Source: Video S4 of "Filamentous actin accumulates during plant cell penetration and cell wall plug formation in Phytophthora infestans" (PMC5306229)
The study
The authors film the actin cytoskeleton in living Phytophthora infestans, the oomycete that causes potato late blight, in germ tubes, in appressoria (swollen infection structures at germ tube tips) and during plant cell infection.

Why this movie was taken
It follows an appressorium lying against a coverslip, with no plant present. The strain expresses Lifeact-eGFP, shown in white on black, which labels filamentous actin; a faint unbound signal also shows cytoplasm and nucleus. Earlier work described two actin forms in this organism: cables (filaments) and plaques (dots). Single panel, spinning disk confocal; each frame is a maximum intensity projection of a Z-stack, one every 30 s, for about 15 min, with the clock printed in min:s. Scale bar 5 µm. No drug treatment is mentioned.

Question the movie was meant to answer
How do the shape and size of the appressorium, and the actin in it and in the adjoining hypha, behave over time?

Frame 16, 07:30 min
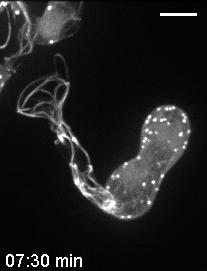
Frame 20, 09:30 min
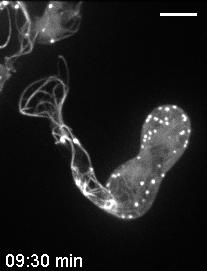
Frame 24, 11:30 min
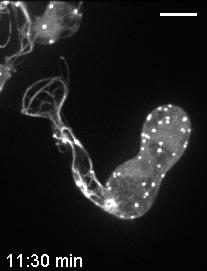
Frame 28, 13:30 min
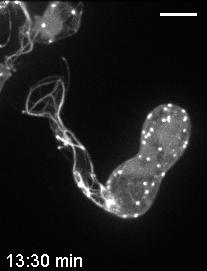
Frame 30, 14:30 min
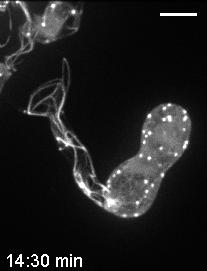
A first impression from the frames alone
Beads and small loops left outside the retreating cables, possibly at membrane–wall attachment points. Seen: a tiny ring appears beside the knot around 07:30. From about 11:30 strands project sideways from the cable envelope and end in bright beads. One separate bead keeps nearly the same place from about 12:00 to 14:30 while cables next to it rearrange. The far corner of the hyphal network also carries a bead as it withdraws. Inference: these could be the tips of membrane tethers held to the wall, like Hechtian strands in plasmolysed walled cells, or plaques that stay fixed while the protoplast shrinks away. This would favour membrane withdrawal over cable contraction inside an unchanged protoplast, and would give cortical plaques an anchoring role. The moving far-corner bead would then be a released attachment.

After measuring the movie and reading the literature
Beaded actin strands trail behind withdrawing germ-tube contents
As a potato-blight germ tube empties, its remaining actin cables pull inward and leave a few short side strands ending in bright dots near the tube's former edge; most of the dots creep along with the retreat, and since neither membrane nor wall is visible, whether they are attachments is untested.

When a Phytophthora cyst germinates, cytoplasm leaves the rear of the germ tube and a wall plug seals it off. The source paper describes this, and this movie shows such an emptied rear behind a resting appressorium.

The main limit first: whether the beads are attachments needs membrane and wall labels, and there are none. The only test that could be run, whether the beads stand still, came out mostly against fixed anchors.

The structures are real. In one germ tube a ring turns into a hook and then a bead (B), a loop turns into a bead on a side strand (A), and a bead (C) separates from the far corner. Drift and noise do not explain them. But two of the three beads move with the retreat. B, which the first reader thought nearly fixed, moves 0.59 µm in 2.5 min and no less than A. Only C lags: it holds still for 1.5 min while the network edge beside it moves just 0.2 µm, then moves too; over 2.5 min the gap grows from 2.0 to 5.1 px. A and B lie on the outline that cables occupied at the start, so cables moved in rather than beads out.

One of five other movies repeats the pattern. In MOESM2 one bead stays at the tube's edge, creeping about 9 px while the cytoplasm front moves 52 px, with a strand crossing the tube. Thin signal also lines both edges there, so the bead may simply sit in remaining cortex. MOESM3's edge dots trace back to plaques that drift and fade, so they do not count as a repeat and speak against plaques as anchors. MOESM1, MOESM4 and MOESM6 show none, but have no emptied tube.

I give 40% to weak, slipping contact with the old edge and 45% to collapsed loop ends in a protoplast that still lines the tube; membrane-covered tethers get about 15%. The wall itself probably keeps its width, since compartments behind plugs do so in Fig. 1; that is from other cells.

The paper never discusses this, yet Fig. 4a shows a beaded side strand, unremarked. Actin in Hechtian strands of plasmolysed plant cells is known (PMC4844282). What remains new is the time course of a few beads in one germ tube and one hypha: a modest lead.

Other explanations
1. Collapsed loop or bundle ends, or folds of residual cortical cytoplasm, inside a protoplast still lining the tube: 0.45. For: ring to hook to bead in A and B; 2 of 3 beads move; edge lining persists in MOESM2. Against: C's growing gap and the MOESM2 bead's lag, though a slow cortex could also lag.

2. Cortical plaques as anchors: 0.05. Against: A and B arise from loops; the 3 plaque-derived dots tracked in MOESM3 move 6-11 px and fade; plaques migrate and vanish in this process. For: bead size is plaque-like.

3. Projection of vertical or end-on cables: 0.09. No Z-stack is supplied, so it cannot be excluded.

4. Drift, bleaching, saturation: 0.01. Saturated pixels steady at 509-611 and drift far below bead motion.

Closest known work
Nearest, PMC4844282 (opened, passages): in plasmolysed Arabidopsis hypocotyl cells GFP-labelled actin follows the shrinking protoplast and extends to the wall in Hechtian strands. Same: actin strands from shrinking contents toward the old edge. Differs: plant, osmotic shock, matched bright field; here an oomycete emptying unprovoked, with no membrane evidence.

PMC5306229 (source, opened): Fig. 4a still, uncommented.

PMC9187236 (opened, passages): P. infestans Lifeact; plaque function 'elusive'; no tethers in the passages returned.

PMC5853952, PMC7284614, PMC7238208: abstract openings only.

Left as new: the time course of bead formation from loops (2 beads), and the lag of 2 beads (C; one in MOESM2).

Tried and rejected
Bead B as a fixed anchor: rejected. Beads beyond the original outline: rejected. Drift: rejected. Wall position from faint haze: not visible. MOESM3 edge dots as a repeat: withdrawn, since they trace to plaques; the nearest-maximum tracks there can hop between neighbours. My earlier statement of C holding for 2 min is corrected to 1.5 min. Fits for B in frames 15-23 and for A often hit a bound, so firm B numbers are frames 25-30.

